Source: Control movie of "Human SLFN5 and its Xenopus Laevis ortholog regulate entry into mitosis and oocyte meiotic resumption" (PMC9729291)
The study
The authors deplete SLFN5 by RNAi in cultured human U2OS cells and test whether it affects the cell cycle and cell growth. They also study its binding partners, and the related frog protein in Xenopus oocytes.

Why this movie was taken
It is the control for a live-imaging comparison with SLFN5-depleted cells. U2OS cells stably expressing EGFP-PCNA were treated with a control siRNA (siLuciferase in the methods, siMock in the main text). PCNA is a DNA replication protein; the authors use its bright foci in the nucleus to identify cells in S phase. Two panels: left, a transmitted-light view; right, fluorescence in greyscale, taken to be EGFP-PCNA (the panels are not labelled). 40x oil objective. The methods give one frame every 7 min for 18–24 h; the analysis covers 12 h. No clock or scale bar is printed, and it is not stated that the file keeps every recorded frame.

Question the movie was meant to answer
How do control cells progress through the cell cycle during filming, and do they divide?

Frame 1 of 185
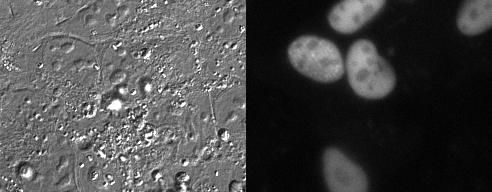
These are U2OS osteosarcoma cells, whose progress through the cycle is reported by EGFP-PCNA. PCNA is the ring-shaped sliding clamp that tethers DNA polymerases to their template. In other work, much of it diffuses freely through the nucleoplasm outside S phase, then clamps loaded at clustered replication forks gather into foci: many fine ones early, fewer and larger ones late. The foci dissolve in G2, and PCNA spreads through the cell when the nuclear envelope breaks down at mitosis. These control siRNA cells set the normal timetable against which SLFN5 loss will be judged.

The cells are now at different stages, as expected of an unsynchronised population. All five nuclei in view, some cut by the field edge, hold PCNA inside an intact envelope, so none is in open mitosis. The oval nucleus of the touching pair has a fine granular PCNA texture, probably early S phase. Its indented neighbour is smooth apart from dark gaps, most likely nucleoli, which largely exclude PCNA; it could be in G1 or G2, and one frame cannot say which. The lowest nucleus is dimmer and also smooth, though lower expression or focus could contribute. In transmitted light the cells lie flat and spread, with granular, vesicle-rich cytoplasm.

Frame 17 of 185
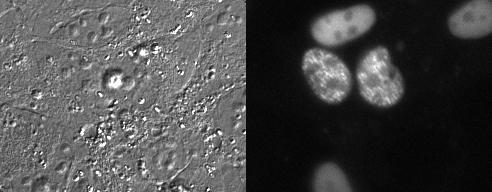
The indented cell has just crossed from G1 into S phase. Its PCNA was even through frame 9, turned faintly grainy by frame 12, and by frame 17 fills the nucleus with foci, sparing the nucleoli. This settles the earlier uncertainty: a smooth nucleus that acquires an early S pattern was in G1, not G2. Probably CDK and DDK activity is firing many licensed origins, and the clamp loader RFC is placing PCNA on the new forks, drawing it from the diffuse pool. If every 7-min frame was kept, the change took roughly half an hour to an hour.

Its oval neighbour, already granular at the start, has developed sharper, more contrasted foci, supporting the early S reading. The two enter S close together, so they might be sisters, though no division was seen. The other nuclei stay smooth, so a general focus shift is an unlikely cause; they remain in G1 or G2, and none has entered mitosis.

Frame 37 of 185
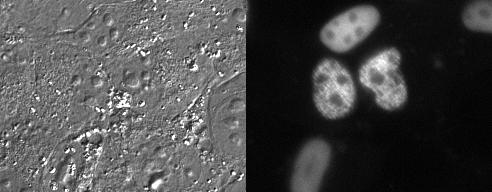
Both neighbouring cells are still replicating DNA, and neither has moved on to a clear mid or late S pattern. PCNA foci stay fine and numerous throughout both nucleoplasms, without the rings around nucleoli and at the nuclear edge, or the few large foci, that mark later S in other work. About 20 frames (2 h 20 min at 7 min each) of this pattern fits a long early S phase, in which old forks terminate and nearby origins fire, so PCNA is probably reloaded continually. Fine image striping prevents following single foci.

The indented nucleus also acquires a deep round dent within one frame interval, between frames 33 and 34, which becomes a shallower notch by frame 37. A refractile rounded body that lay over this spot until frame 33 gives way at the same moment to a flat, vesicle-rich cluster there. The body has probably sunk onto the nucleus or been taken up by the cell, and presses on the envelope. The PCNA foci persist, so replication evidently tolerates the deformation. The brighter patch in that nucleus may be a thicker lobe rather than more replication.

The other three nuclei remain smooth, still in G1 or G2, and no cell divides.

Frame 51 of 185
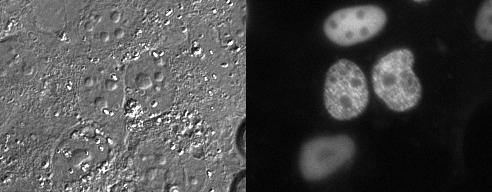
The two neighbouring cells are still copying their DNA. PCNA remains in fine foci throughout both nucleoplasms, with no clear mid or late S pattern, about 4.5 h after the indented cell entered S at 7 min per frame. Its foci look softer by frame 51, but fine striping and focus limit that reading. Its nucleus rounds out as the vesicle cluster's dent relaxes, and the bright patch dims, as a flattening lobe would.

At one field edge another reporter-positive nucleus comes partly into view from frame 38 with a few very bright PCNA clumps, a late S pattern. The clumps are gone at frame 46, leaving even PCNA, so this cell has probably just entered G2, although only a sliver is seen.

At another edge, a flat cell without detectable EGFP-PCNA loses its distinct nucleoli by frames 46–47, rounds into a steep-sided profile by 48–49, and shows two rounded profiles by frame 51. Nucleolar loss followed by rounding makes mitosis and division likely, though chromosomes are not resolved. The earlier counts therefore cover only reporter-positive cells.

The elongated smooth nucleus above the pair, slightly smaller than theirs, stays free of foci, still G1 or G2. The dim one turns and broadens, probably following its cell's shape.

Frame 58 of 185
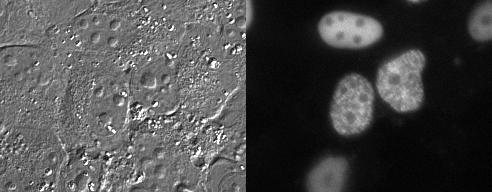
The two neighbouring cells remain in S phase, now more than 5 h after the indented cell entered at 7 min per frame. PCNA still marks sites throughout both nucleoplasms, but the texture looks somewhat softer and blotchier. Replication may be shifting toward later domains, though softer focus could do the same, and no clear rings around nucleoli or large late foci have formed. The bright patch in the indented nucleus persists beside its main nucleolus, so a thicker lobe may not be the whole explanation.

The rounded profiles at the field edge leave view by about frame 54, and a thin, flat cell margin lies nearby from frame 55. Daughters re-spreading after mitosis would fit, but so would cells drifting out and a neighbour extending its lamella.

The elongated smooth nucleus turns without acquiring foci; almost 7 h of this slightly favours G1, although a long G2 remains possible. The dim nucleus narrows as its cell moves toward the field edge. A smooth reporter-positive nucleus comes back into view at the edge where PCNA clumps vanished at frame 46. It is probably the same cell, now in G2.

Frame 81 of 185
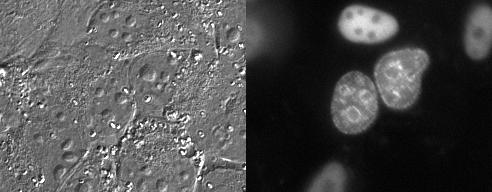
The two neighbouring cells have moved from early into mid S phase. PCNA leaves much of the nucleoplasm and concentrates around nucleoli and along the nuclear rim. An arc appears at the oval cell's lowest nucleolus around frame 62, rings are clear by frame 69, and rims sharpen by frames 77–81. As early-replicating euchromatin is finished, its clamps are probably unloaded and PCNA is reloaded at later origins in heterochromatin anchored to nucleoli and lamina. The indented cell took roughly 6 h from S entry to this pattern, at 7 min per frame. The elongated smooth nucleus keeps even PCNA after about 9 h, arguing against focus as the cause; it is still in G1 or a long G2.

A reporter-positive cell at the field edge probably goes through mitosis. Its nucleus loses its sharp boundary between frames 68 and 69, and its peak signal nearly halves. Dim PCNA fills a broad, cell-sized area from frame 71 to 78, as after envelope breakdown, and a brighter core begins to form inside it by frames 79–81, probably a daughter nucleus starting to re-import PCNA. If this is the cell whose clumps vanished at frame 46, its G2 lasted about 2.7 h. Focus is soft and the edge cuts the cell, so cleavage itself is not seen.

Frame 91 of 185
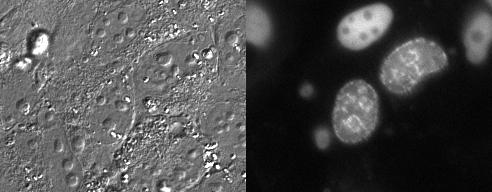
The two neighbours remain in mid-to-late S phase, about 9 h after the indented cell entered it at 7 min per frame. PCNA still lines their nucleoli, and their rims become more beaded by frame 91, probably reflecting clustered replication in lamina-associated heterochromatin. Their nuclei draw apart and the indented one lengthens into a bean shape, so replication continues while the cells move.

The dim nucleus is lost as an intact structure. It becomes lobed through frames 83–84, then gives way by frame 85 to one compact PCNA body holding less than a third of the earlier nuclear signal, and to two separate, unequal bodies from frame 88. Apoptotic condensation and fragmentation is the likeliest explanation, though the bodies shift so quickly that their continuity is uncertain and part of the nucleus may have left view. Division is less likely because no whole-cell PCNA stage appears and the bodies are small and unequal.

The daughter at the field edge rebuilds its nucleus: PCNA concentrates into a smooth, sharpening core while the surrounding cytoplasmic pool fades by about half from frame 80 to 90. The core gains as the cytoplasm loses, which is how re-import after mitosis should look, and it argues against a nucleus merely coming into focus. The elongated smooth nucleus still lacks foci.

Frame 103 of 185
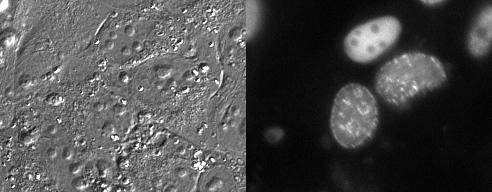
The indented cell is passing from mid into late S phase, about 10.5 h after S entry at 7 min per frame. PCNA fades from the rings around its nucleoli by frames 95–97. It then gathers into fewer, brighter clumps along the nuclear rim and in the lobe facing its neighbour by frames 101–103, while the rest of the nucleoplasm turns smooth. Forks around the nucleoli have probably finished and released their clamps, leaving the last heterochromatin clusters to copy. A tilt or focus change could hide some rings.

The oval cell keeps clear perinucleolar PCNA, even though it was granular first. It therefore seems to be moving through S more slowly, so the two cells need not be synchronous.

The two compact bodies fade without rebuilding a nucleus. One dims beside the oval nucleus by frames 96–99 but remains there as a faint dot, and the other dims sharply by frame 103. This supports apoptosis over division; neighbours may have engulfed the remnants, whose EGFP is then quenched or degraded, but uptake is not shown.

The pair's nuclei have grown by roughly a fifth to a third since early S, while the elongated smooth nucleus has kept its size and still lacks foci after nearly 12 h. That favours G1 over G2. A partly visible nucleus at the field edge turns slightly grainy from about frame 99.

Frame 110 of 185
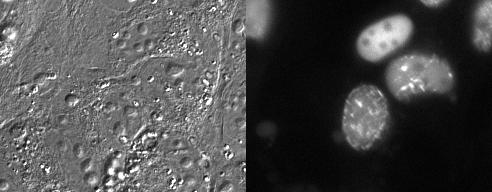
The indented cell is now deep in late S phase, more than 11 h after it entered at 7 min per frame. The many small PCNA foci in the lobe facing its neighbour fade between frames 105 and 108, leaving a few large, bright clumps beside the indentation and scattered spots on the rim. Another clump appears deep in that lobe at frames 109–110, either a late heterochromatin block beginning replication or one tilted into focus. A nucleolus now shows as a dark gap without a PCNA ring, which strengthens the view that its surrounding forks have finished.

The oval cell is starting the same transition: its clearest perinucleolar ring breaks up by frames 109–110, while short, bright stretches persist at the rim. It still trails its neighbour.

The partly visible nucleus at the field edge has crossed into S phase. Its PCNA was even whenever it was in view up to about frame 97, grainy from frames 99–103, and is patchy by frames 105–107. A smooth nucleus that gains this pattern was in G1, which here lasted more than 11 h if it is the same cell throughout.

The elongated smooth nucleus shows no such change after 12.7 h, so a general focus shift is an unlikely cause.

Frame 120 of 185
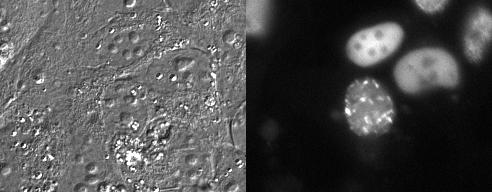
The indented cell finishes S phase and enters G2. Its smaller PCNA clumps beside the indentation vanish by frames 113–114, while the deep clump noted at frame 110 swells into one very bright mass and a few patches persist at the far rim. That growth favours a late block of heterochromatin replicating over a tilt into focus. Satellite-rich DNA firing many origins together is one possibility: multi-megabase human satellite 2 and 3 arrays replicate late in other human cells (PMC9187705). The mass shrinks by frame 115 and is gone by about frame 118, leaving PCNA even outside the nucleoli. The last forks have probably terminated and the unloader ATAD5-RLC has released their clamps. Its neighbour's foci stay sharp, so defocus is unlikely. S phase lasted roughly 12 h at 7 min per frame.

The oval cell now reaches late S: its fine PCNA foci and rings give way to fewer, larger clumps by frames 117–120.

The elongated smooth nucleus still lacks foci after almost 14 h, long for a normal G2; prolonged G1 or arrest is likelier. No reporter-positive cell divides in this interval.

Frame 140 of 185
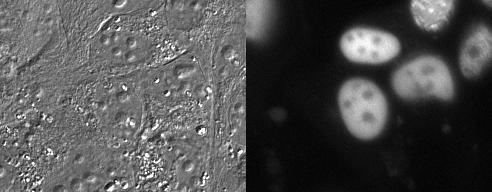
The oval cell now finishes S phase and joins its indented neighbour in G2. Its many PCNA clumps persist through frame 123 and shrink to about three at the nuclear rim by frames 125–127, with one dominating, as in the indented cell. They are gone by about frame 129, leaving even PCNA around sharply outlined nucleoli. The last heterochromatin clusters probably finish nearly together, and their clamps are released into the diffuse pool. S phase lasted about 15 h at 7 min per frame, and perhaps little more, because this cell was only faintly granular at frame 1 and its foci were still sharpening over the next two hours. Its neighbour took about 12 h. This confirms the slower pace suggested earlier.

The indented cell has spent about 2.5 h in G2 without foci returning, probably building up cyclin B-CDK1 activity toward mitosis.

At the field edge, one nucleus moves further into view with bright, elongated PCNA clumps, so it is probably in mid to late S; another keeps the mottled texture of the S phase it entered near frames 99–107. The elongated smooth nucleus still lacks foci after 16 h, yet its PCNA signal has risen steadily by about 40%. The indented neighbour has not brightened since its S phase ended, so display scaling is an unlikely cause and the smooth nucleus is probably accumulating PCNA.

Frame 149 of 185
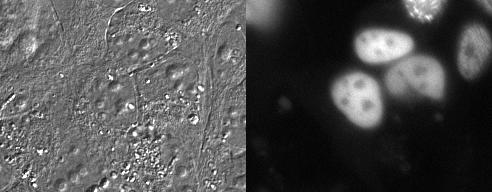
The indented cell stays in G2, but its nucleus is folding. A crease is clear by frames 142–144, and by frame 149 it runs in from the old indentation, setting off a dimmer lobe beside the oval nucleus. The lobe is probably tucked out of the focal plane or thinner, so its lower signal need not mean less PCNA. PCNA stays nuclear, so the envelope remains closed. Cytoskeletal or organelle pressure is the likeliest cause, as the three central nuclei crowd together. Envelope dents made by dynein near centrosomes in prophase are an alternative, but nothing else here signals mitosis.

PCNA foci have not returned in either neighbour, about 3.6 h (indented) and 2.2 h (oval) after S phase ended at 7 min per frame, consistent with ordinary G2. The elongated smooth nucleus still lacks foci after 17 h. The edge nucleus with elongated PCNA clumps keeps them, so it is still replicating. No reporter-positive cell divides in this interval.

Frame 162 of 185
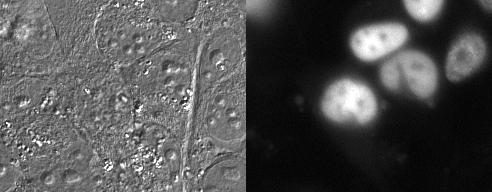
The oval cell is probably leaving G2 for prophase, about 3.8 h after its S phase ended at 7 min per frame. Its nucleus rounds up by frame 160. By frame 162 its lower edge is notched, PCNA is brightest at the centre, and the nucleoli blur in both views while a neighbour's stay distinct. Rising cyclin B-CDK1 activity would round the cell, thicken the nucleus and start nucleolar disassembly; dynein pulling near a centrosome could make the notch. Vesicle pressure or tilt remains possible, and PCNA is still nuclear, so the envelope has not opened.

The indented cell, about 5 h past S, has no foci. Its crease softens near frame 156, then opens into a deep cleft by frames 161–162. The fold is hours old, which points to mechanical deformation, but in HeLa cells inward invaginations of the nucleus grow in late G2 and prophase (PMC10338514), so the sudden deepening may mean this cell is nearing mitosis too.

The edge nucleus finishes S phase: in the part in view, its PCNA clumps give way to one bright mass by frame 155, which shrinks and is gone by about frame 161. This resembles the endings of both neighbours, suggesting a last-replicating heterochromatin block that such cells share. The elongated smooth nucleus still lacks foci after almost 19 h.

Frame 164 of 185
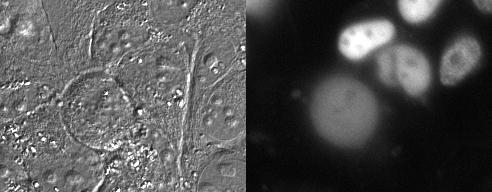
The oval cell has entered open mitosis, the first of the central cells to do so. Between frames 162 and 163 its nuclear boundary is lost and PCNA floods the whole cell, dimming as the same pool fills a larger volume. Cyclin B-CDK1 has probably phosphorylated nuclear pores and lamins, so the envelope breaks down within one frame interval. This confirms the prophase reading at frame 162 and puts G2 at nearly 4 h, at 7 min per frame. The dim, cell-wide signal repeats what the edge cell showed at frames 71–78, here with the whole cell in view.

The cell rounds up at the same time: a steep, circular border appears in transmitted light, and a PCNA-filled tail still extends from the cell at frame 163 but is gone by 164, probably drawn in as cortical actomyosin tightens. Chromosomes are not resolved, so prometaphase is inferred.

The indented cell finished S phase earlier but remains in G2 after more than 5 h, its PCNA still nuclear, so the oval cell has overtaken it. Its cleft persists with the envelope still closed.

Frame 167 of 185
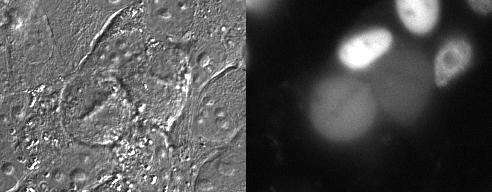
The indented cell has now entered open mitosis too, only two frames after its oval neighbour. Its nucleus is still closed at frame 164, but by 165 PCNA has spread through the whole cell, so the envelope broke down within one interval, about 5.5 h after S phase ended at 7 min per frame. Its trailing process shortens by 167 as it rounds up. The cleft that opened at frames 161–162 thus came less than half an hour before breakdown, which fits prophase deepening an older fold.

The oval cell has reached metaphase or is close to it. A straight bar crosses it in transmitted light by frame 167, matching a faint PCNA-poor stripe visible from 165. Spindle microtubules have probably aligned the condensed chromosomes there, which exclude most PCNA. No anaphase is visible, perhaps because the spindle checkpoint is still active.

The mottled edge nucleus gathers PCNA into a ring around its nucleolus, clear by frames 166–167, probably entering mid S about 7 h after its foci first formed, close to the indented cell's pace; focus may contribute. The elongated smooth nucleus still lacks foci.

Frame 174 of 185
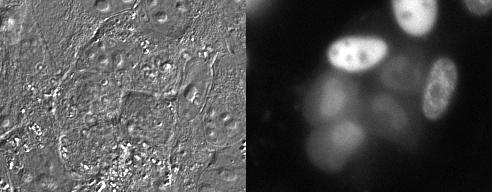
Both neighbouring cells complete division, the first reporter-positive cleavages seen directly here. The oval cell elongates by frame 169, when its metaphase bar is no longer single, so anaphase has probably begun. By frame 170 it is two rounded daughters. The indented cell shows a chromosome bar around frame 169 and is also pinched in two by 171–172. Once every kinetochore is attached, APC/C probably triggers loss of cohesin and cyclin B, separating the chromatids and letting RhoA-driven actomyosin constrict the equator. From envelope breakdown to a two-lobed cell took about 40–50 min in each, at 7 min per frame.

The daughters then rebuild nuclei. PCNA starts concentrating into one patch per cell in the oval pair by frame 172 and in the dimmer pair by 173, as resealed envelopes and new pores probably restore import. In the dimmer pair the returning PCNA already outlines curved shapes by frames 173–175, one of them around a PCNA-poor centre. Much PCNA remains cytoplasmic at frame 174, so import is unfinished. No foci appear, as expected on entering G1.

The edge nucleus keeps its perinucleolar PCNA ring while turning, supporting mid S. The elongated smooth nucleus still lacks foci after 20 h.

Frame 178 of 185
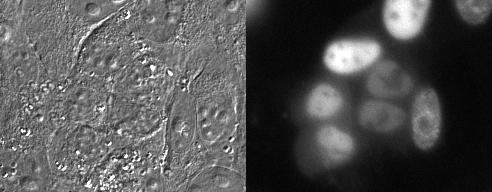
The four daughters are completing mitotic exit and rebuilding interphase nuclei, about 50 min after the cells pinched in two at 7 min per frame. PCNA continues to move from cytoplasm into nucleus, so the nuclei sharpen and brighten while the surrounding cytoplasm dims. Falling CDK1 activity and PP1/PP2A phosphatases have probably allowed the envelopes to seal, with newly assembled pores importing PCNA as chromatin decondenses. The pace differs even between sisters: in the brighter pair, one daughter has nearly cleared its cytoplasm by frame 178, while the other still holds a visible cytoplasmic pool.

One dimmer daughter keeps the C shape around a PCNA-poor centre that it showed when import began, and its sister's curved outline fills in. The C shape probably retains the curved or ring-like arrangement of chromosomes around the spindle pole, though a fold or large nucleolus is possible. Small dark gaps appear in the brighter daughters by frames 176–178, probably nucleoli reassembling as rDNA transcription resumes.

No daughter has foci, consistent with early G1. The edge nucleus keeps its mid-S pattern, and the elongated smooth nucleus remains without foci.

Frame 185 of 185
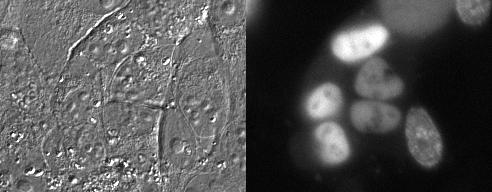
Another reporter-positive cell now enters open mitosis. Its smooth nucleus at the field edge becomes notched by frame 183; at 184 the nucleus fades while PCNA spreads around it, and by 185 dim PCNA fills a broad area, as expected after envelope breakdown. It stayed at this edge since its S phase ended near frames 161–162, giving a G2 of about 2.6 h at 7 min per frame, shorter than in the two neighbours.

The four daughters keep importing PCNA and settle into early G1 without foci. The lagging bright daughter's cytoplasmic pool shrinks further but is still faintly visible about 100 min after cleavage. A distinct border separates the dimmer sisters as they flatten. The C-shaped daughter's dark centre opens into a side notch by frames 180–181 and persists, so a nucleolus is unlikely; chromosomes curved around a centrosome, or a fold, fit better.

The mid-S nucleus loses a clear perinucleolar ring and shows brighter clumps, perhaps progressing later, though its rotation could contribute. Another nucleus entering view has patchy PCNA and is probably in S phase as well. The elongated smooth nucleus still lacks foci after 21.5 h: controls divide, but not all cycle within this window.

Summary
EGFP-PCNA reports DNA replication as clamps load at clustered forks, and mitosis as the nuclear envelope opens and PCNA fills the cell. Times assume 7 min per frame.

Two neighbouring cells carry the story. The oval one is just becoming granular at the start; the indented one passes from G1 into S by about 2 h (frames 9–17). Both show fine foci, then perinucleolar and rim patterns by 9 h, then fewer, larger clumps, as euchromatin and then heterochromatin is probably copied. Foci disappear at about 13.7 h in the indented cell and 15 h in the oval one, leaving even nuclear PCNA in G2. The envelopes open at about 19 h, only two frames apart; both cells cleave by 20 h, and four daughters re-import PCNA without foci, as expected in early G1. Cells at the field edge repeat parts of this: one probably passes through mitosis at about 8–9 h, one enters S near 12 h and reaches mid S some 7 h later, and one ends S near 19 h and enters mitosis at 21.5 h. One dim nucleus was lost at 10 h, probably by apoptosis, and one smooth nucleus never gained foci.

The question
Yes, control cells progress through the cycle and divide. For the two central cells the answer is clear: S entry of the indented cell (frames 9–17), mid S (69–81), late S and its end (103–130), envelope breakdown (163, 165), cleavage (170–172) and rebuilt nuclei (173–185). Its S phase lasts about 12 h and G2 about 5.5 h; the oval cell takes about 15 h and nearly 4 h. G2 in the last edge cell takes about 2.6 h. Mean values of 7.6–10.1 h for S and 3.4–4.0 h for G2 were reported across three human cell types including U2OS (PMC6423720), so S is long here.

For the population the answer is only partial. Few cells are in view, some leave or are cut by the edge, no complete G1 is measured (one edge nucleus stays smooth for over 11 h before S), and timing depends on every frame being kept. The movie alone cannot show any SLFN5 effect.

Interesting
First, the oval cell finishes S later but enters mitosis slightly before its neighbour, after a shorter G2. Independent variation is the likeliest reading, since phase durations were uncoupled in single unstressed U2OS cells (PMC6423720); compensation of long S by short G2 is possible. The timing is fairly sure, the link speculative. Many tracked cells, including known sisters, would test whether the durations anticorrelate.

Second, S phase ends with one dominant PCNA mass in the indented cell (frames 110–118), probably also in an edge cell (155–161), and in the oval cell with one dominant clump and two smaller ones (124–128). A large late satellite block is possible, as human satellite 2 and 3 arrays replicate late (PMC9187705); I am moderately sure of the pattern, not its identity. EdU pulses with satellite FISH at the end of S would test it.

Third, the smooth nucleus stays without foci for 21.5 h and hardly changes size, yet its PCNA signal rises steadily, by nearly half by frame 161, while the indented neighbour does not brighten in G2. Display scaling is therefore unlikely. A long G1 or an arrest with continued reporter synthesis would fit; ordinary quiescence fits less well, because endogenous PCNA falls on cell cycle exit (PMC5464964), although an added reporter need not follow it. The missing foci and the rise are clear, the cause unknown. DNA content, p21, cyclin A and a CDK2 sensor would distinguish these states.

